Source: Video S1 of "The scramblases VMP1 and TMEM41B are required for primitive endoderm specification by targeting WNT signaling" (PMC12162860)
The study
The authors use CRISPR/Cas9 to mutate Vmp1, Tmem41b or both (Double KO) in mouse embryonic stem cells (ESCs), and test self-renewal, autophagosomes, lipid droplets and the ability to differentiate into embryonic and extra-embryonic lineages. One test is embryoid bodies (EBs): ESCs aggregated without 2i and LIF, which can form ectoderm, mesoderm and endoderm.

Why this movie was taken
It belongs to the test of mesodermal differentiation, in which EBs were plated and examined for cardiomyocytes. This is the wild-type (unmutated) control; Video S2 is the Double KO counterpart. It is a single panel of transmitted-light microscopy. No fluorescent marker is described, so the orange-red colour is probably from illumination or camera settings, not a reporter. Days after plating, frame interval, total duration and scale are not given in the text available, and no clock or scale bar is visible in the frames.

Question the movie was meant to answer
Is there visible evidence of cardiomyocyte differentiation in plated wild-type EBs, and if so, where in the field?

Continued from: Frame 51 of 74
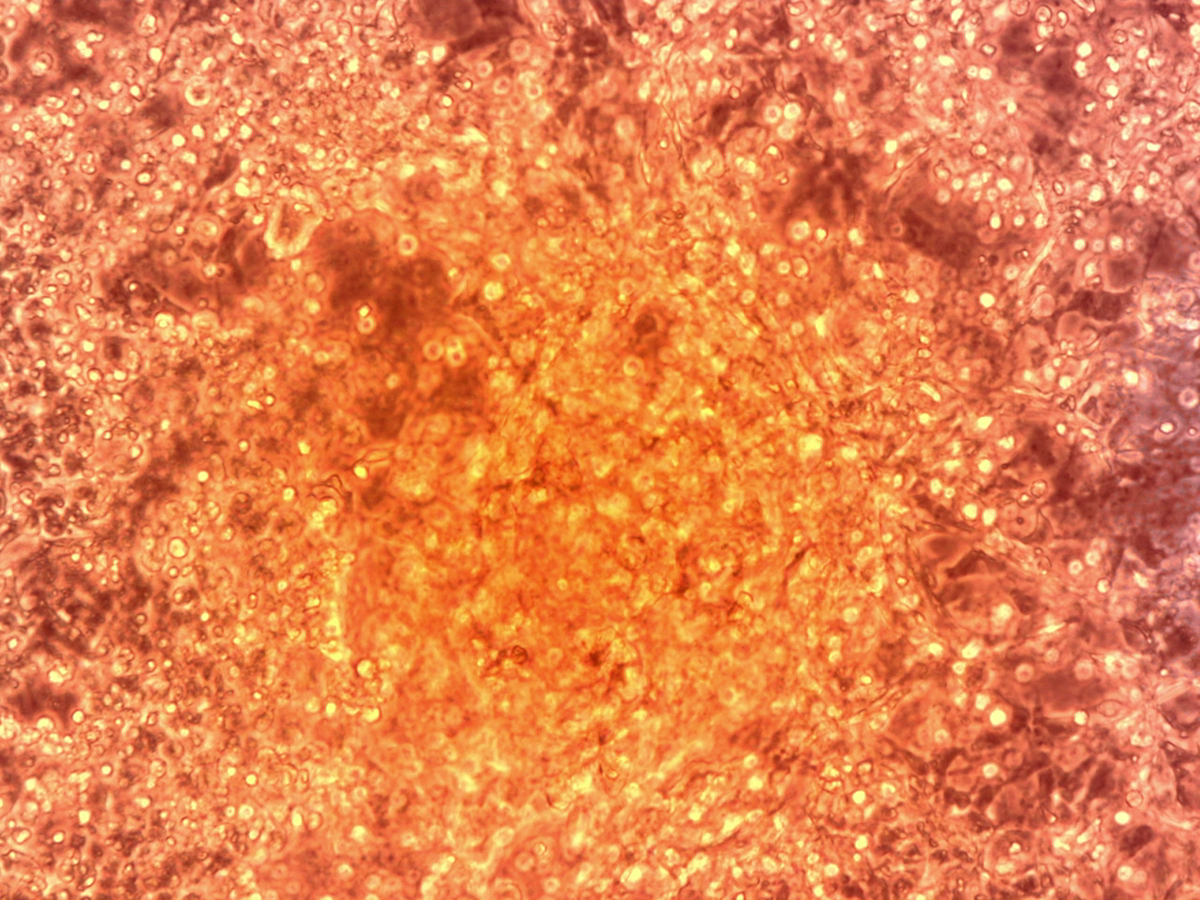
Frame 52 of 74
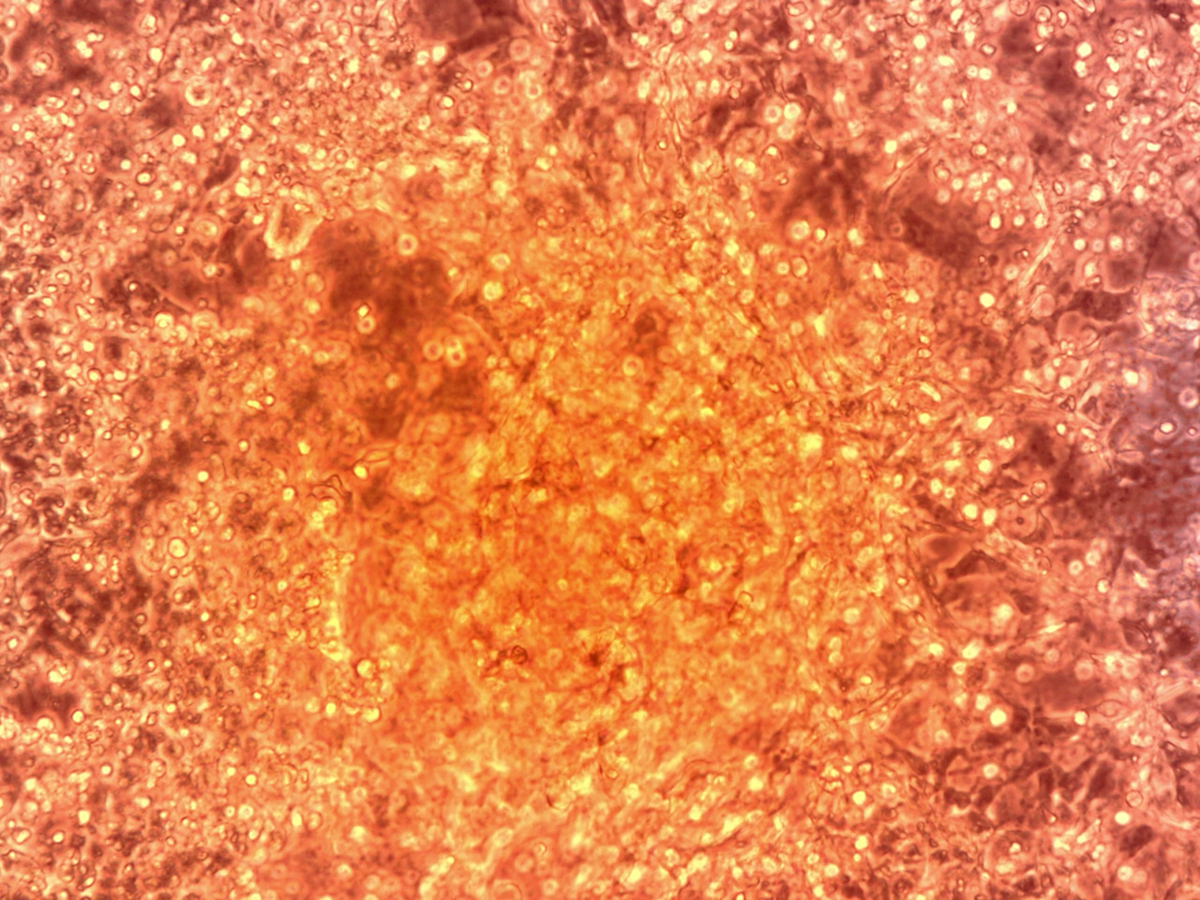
The two ends of the arc are now in different phases: the far band and flank begin to relax while the upper central tissue reaches its peak. Cells of the far band move clearly back outward and those of the flank start to, but the upper edge and the tissue around the compact dark body are drawn a little farther toward the centre. The dark body keeps its rounded head without its long tail, and the ring-shaped cell beside it stays sharp, as expected if this part is still shortened.

The first beat passed through the same split around frame 27. If these are cardiomyocytes, calcium is probably already falling and cross-bridges releasing in the parts that fired first, while myosin still holds tension in the parts that fired later. Passive cells pulled between them could lag for mechanical reasons, and row-by-row camera readout may add to the delay. Outward return of the upper tissue and recovery of the dark body's tail would complete the second beat.

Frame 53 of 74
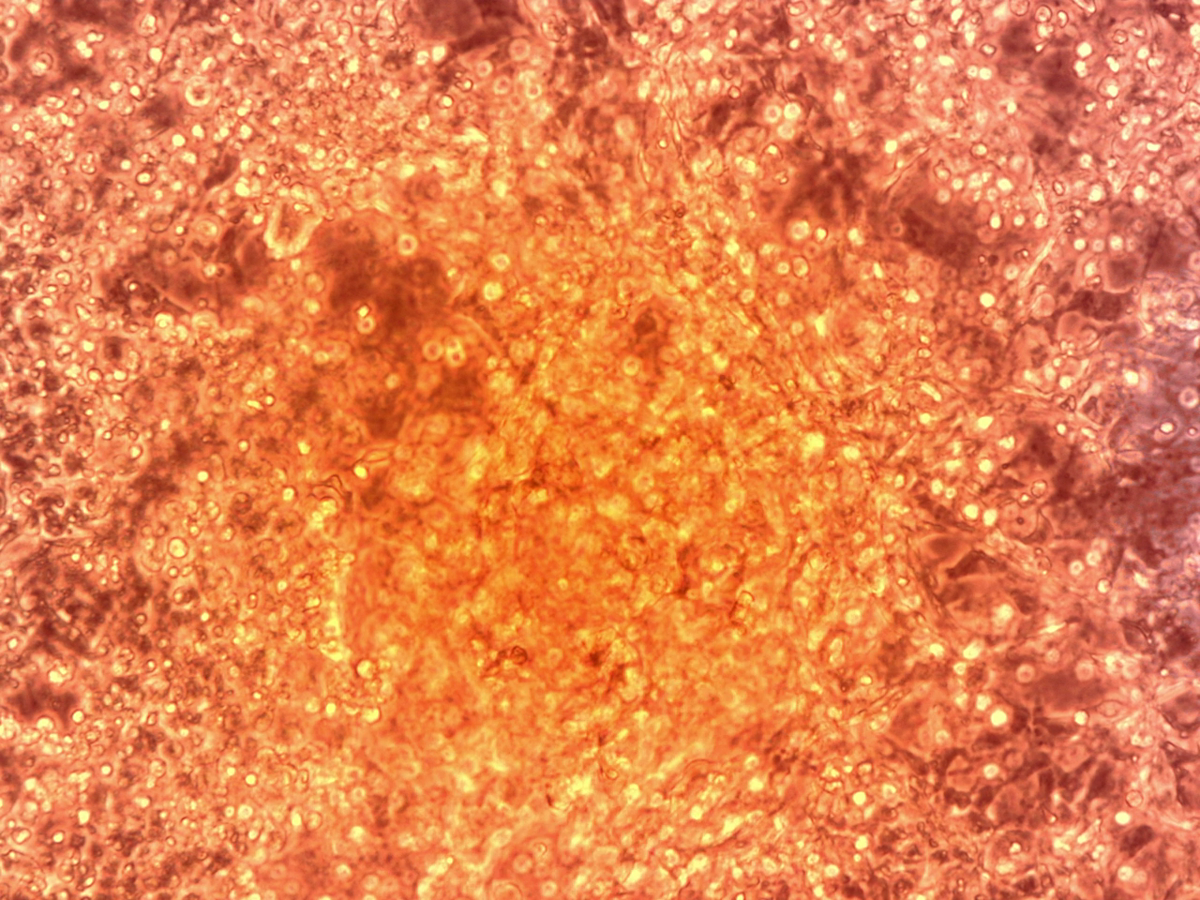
The whole arc now recoils, in the largest step of the second beat's relaxation. The bright round cells on the flank move back outward by about half of their remaining displacement, the far band by more, and the upper central tissue turns and follows. The compact dark body regains part of its tail, and a small dark granular structure between it and the flank comes back into focus. The paired round cells by the dense clump move little, so the tension is being released within the arc.

Counting the opening movement at frames 2 to 3 and the recoil at frames 27 to 28, three relaxations are now spaced about 25 frames apart, which fits a steady pacemaker and a reproducible contraction better than irregular twitching.

If these are coupled cardiomyocytes, calcium has probably fallen enough for most cross-bridges to detach, while stretched neighbours and matrix restore length. Spontaneous, rhythmic beating is now well supported in the arc of tissue around the thick centre. It makes cardiomyocyte differentiation likely in the wild-type outgrowth, though without a marker identity still rests on movement.

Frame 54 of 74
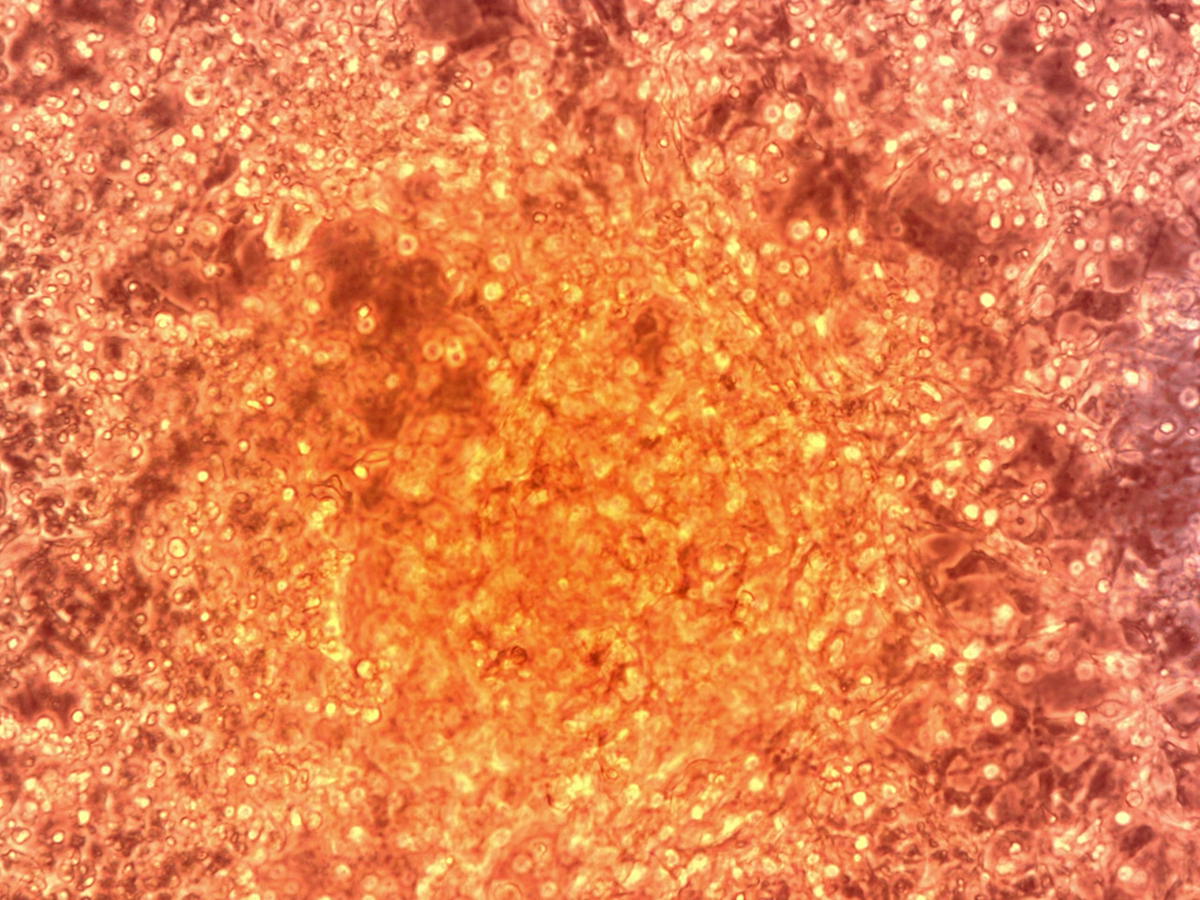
The arc keeps relaxing, with a second step about half to two thirds the size of the last. The bright round cells on the flank move visibly outward again, and the upper central tissue, which let go later, makes a step as large as its first. The compact dark body's head and tail become better defined, the ring-shaped cell beside it fades, and small bodies at the tissue's upper edge regain crisp outlines. The paired round cells by the dense clump hardly move.

The tissue now looks as it did at frame 4, which strengthens the view that the movie opened during the relaxation of an earlier beat. Remaining displacement roughly halves with each frame, as expected of a smooth elastic return with some drag. If these are coupled cardiomyocytes, most cross-bridges have probably already detached. The remaining movement could reflect the last calcium being cleared, or the viscous give of non-beating cells and matrix; transmitted light cannot separate the two.

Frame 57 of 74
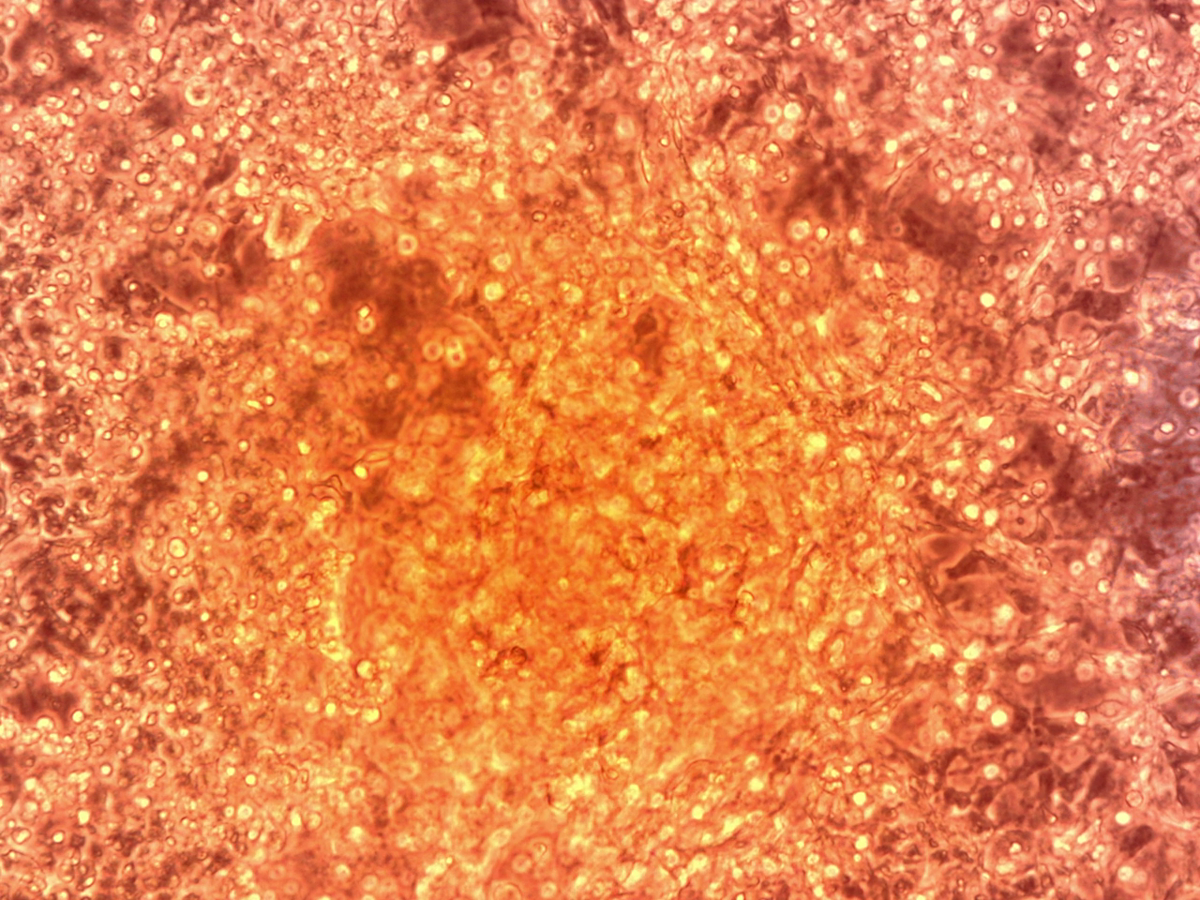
The arc comes back to rest after its second beat. The bright round cells on the flank and the upper central tissue creep outward by a last small amount, well below the steps of the recoil, and the ring-shaped cell beside the compact dark body loses its focus. The dark body keeps its head and tail.

The tissue settled in the same way after the first beat, around frame 30, so each contraction leaves no visible lasting displacement: neighbouring cells and matrix return elastically. If these are coupled cardiomyocytes, calcium is probably low again, ion channels are recovering, and pacemaker-like cells are beginning another slow depolarisation. With onsets at frames 25 and 50, the next would fall near frame 75, just past the movie's end, so stillness from here would fit the rhythm rather than count against it.

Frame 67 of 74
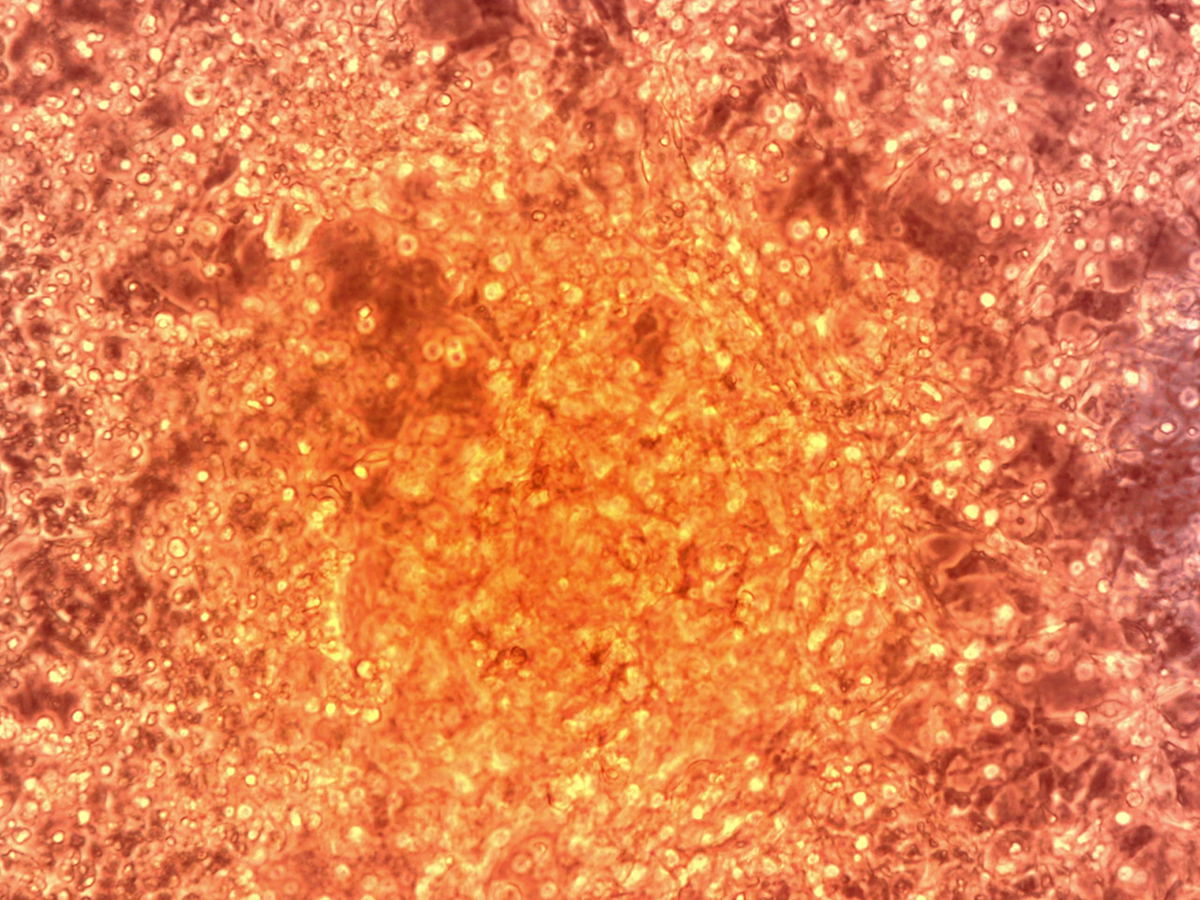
The patch stays at rest from frame 57 through frame 67, with no shortening and no slow creep beyond a trace. The compact dark body keeps its head and tail, and the bright round cells and slender cells on the flank keep the positions they regained after the second beat. The flat cells and dark clumps beyond the flank do not contract either; only faint shading out there flickers, without moving any cell.

This is the third long rest in the movie, and like the earlier two it contains no premature or partial beat. That fits a patch driven by one dominant pacemaker, though with only two complete beats the evidence for regularity is modest. If these are coupled cardiomyocytes, calcium is probably low, myosin is largely disengaged and pacemaker-like cells are drifting toward threshold, none of which transmitted light can show. Stillness is expected this long before frame 75, so it neither strengthens nor weakens the cardiac reading much.

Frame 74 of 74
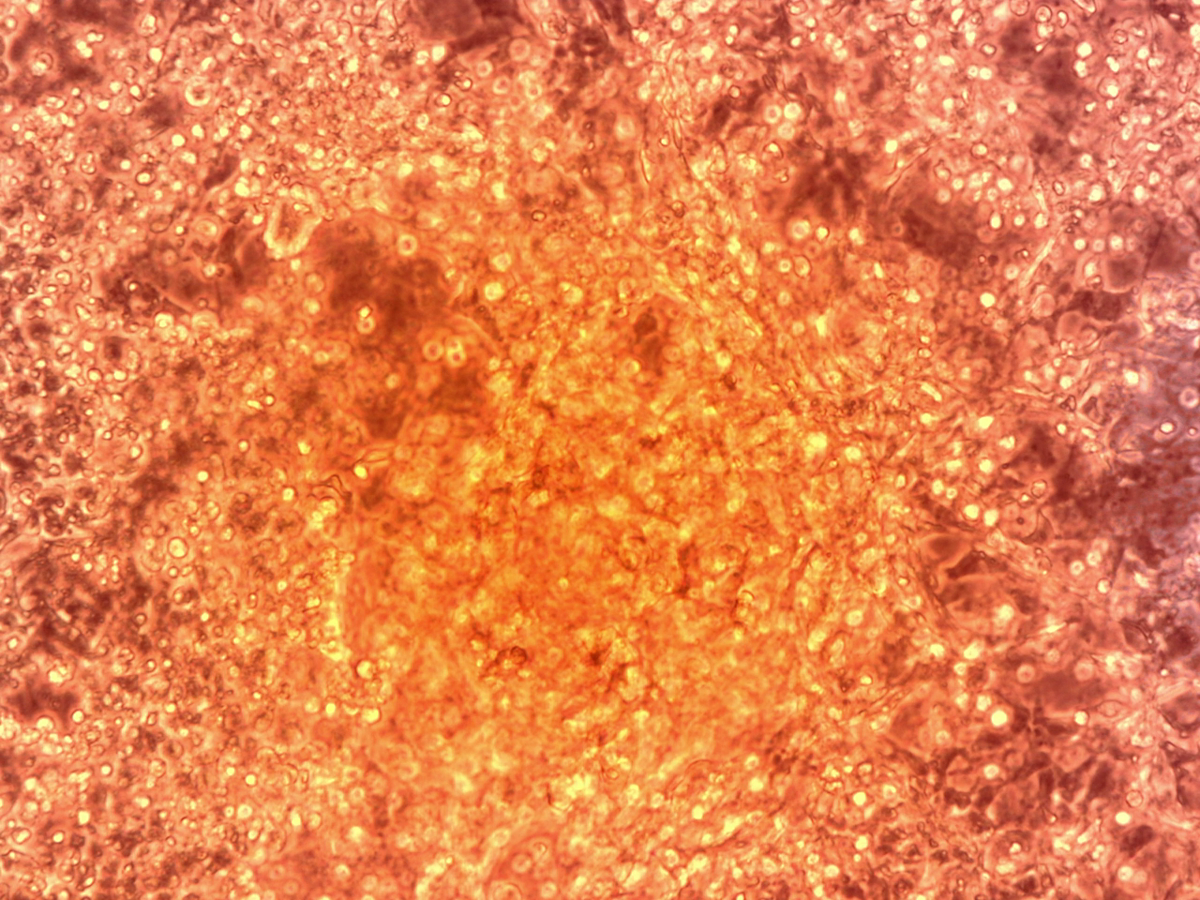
The patch stays at rest to the last frame: the compact dark body keeps its head and tail, and the bright round cells and slender cells on the flank hold position, with only faint shading flickering farther out. The movie ends about one frame before the next onset would be due, so the predicted third complete beat is untested. Without a frame interval, 25 frames cannot be converted into a beating rate.

Across the movie, an arc of tissue around the thick centre contracts and recoils twice in the same way, after what was probably the end of an earlier beat, while no other area visibly beats. The arc runs from the upper central tissue down the flank and curls round to the far band; the middle of the thick centre stays almost still. Pacemaker-like cardiomyocytes driving coupled neighbours are the likeliest source, so this wild-type outgrowth probably reached functional cardiac differentiation. Spontaneously active smooth or skeletal muscle is less likely but not excluded without a marker, and a comparison with the Double KO needs more than this one field.

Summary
Embryonic stem cells leave self-renewal without 2i and LIF, and some descendants can pass through mesoderm to become cardiomyocytes. In other cultures, pacemaker-like cells depolarise spontaneously, gap junctions spread excitation (connexins 40, 43 and 45 are expressed in mouse ESC-derived cardiomyocytes, PMC4575154), and calcium lets myosin shorten sarcomeres until it is cleared.

This wild-type outgrowth behaves like such a coupled patch. It opens shortened: frame 1 matches the contracted tissue of frame 51, and frames 2 to 4 are relaxation. It rests until frame 23. An arc of tissue around the thick centre begins to contract at frame 24, first in the far band and flank and about one frame later in the upper central tissue, draws cells toward the centre by up to about a quarter of a round cell's width at frame 26, is recoiling by frame 27 and settles near frame 30. The same arc contracts at frame 50, peaks at frames 51 to 52, recoils at frames 52 to 54 and rests from about frame 57 to frame 74. Tissue is more than half shortened for about two and a half to three frames of a cycle of about 25, visible motion lasts about six, and no lasting displacement remains. Without a frame interval, these counts give no beating rate. Calcium and electrical activity are inferred, not seen.

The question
Yes: the movie shows functional evidence consistent with cardiomyocyte differentiation, in an arc that runs from the upper central tissue along the flank and round to the far band, covering about a fifth of the field. The middle of the thick centre barely moves. Local, repeated, reversible contraction is clear at frames 24 to 28 and 50 to 54, with frames 1 to 4 the end of an earlier beat. The paired round cells by the dense clump move less than a quarter as far as the flank cells, arguing against stage drift. The answer is partial. Beating areas in other mouse embryoid bodies have been confirmed as cardiac with an alpha-MHC reporter (PMC10261723), but no marker is used here, and other spontaneously contracting muscle, such as the skeletal myotubes that can form from human embryonic stem cells (PMC4672046), is not excluded. Which cells contract and which are dragged is unresolved. The companion Double KO field also contains a locally and repeatedly contracting patch, so the mere presence of beating does not separate these two fields, and one field each cannot show how often embryoid bodies beat.

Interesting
The far band and flank lead and the upper central tissue follows, in both onsets and all three relaxations, by up to about one frame. Excitation spreading from a pacemaker near the far band is one guess. Row-by-row camera readout could create most of that lag, but not the smaller lead, about a fifth of a frame or more, of the flank over tissue at the same image height on the other side of the centre; passive drag could. Moderately sure of the order, unsure of the cause. Fast calcium imaging with the dish rotated would separate these.

The arc pulls inward around a centre that hardly moves. The centre could be non-cardiac, stiff, or balanced by pulls from all sides. Moderately sure of the stillness; the cause is a guess. Calcium imaging, followed by cardiac troponin T and connexin 43 staining of the same field, would tell.

Sideways movement explains more than half of the change in texture during beats; the rest, including the ring-shaped cell that sharpens at the same stage each time, probably reflects thickening or tilting. Fast imaging at several focal depths would test it.

After its peak, displacement roughly halves with each frame and ends in a faint tail. Slow calcium clearance or viscous drag from passive cells and matrix could set this. Low confidence, given coarse sampling. Simultaneous calcium and motion recording would help: motion outlasting the calcium signal would favour drag, though slow cross-bridge release must be excluded.

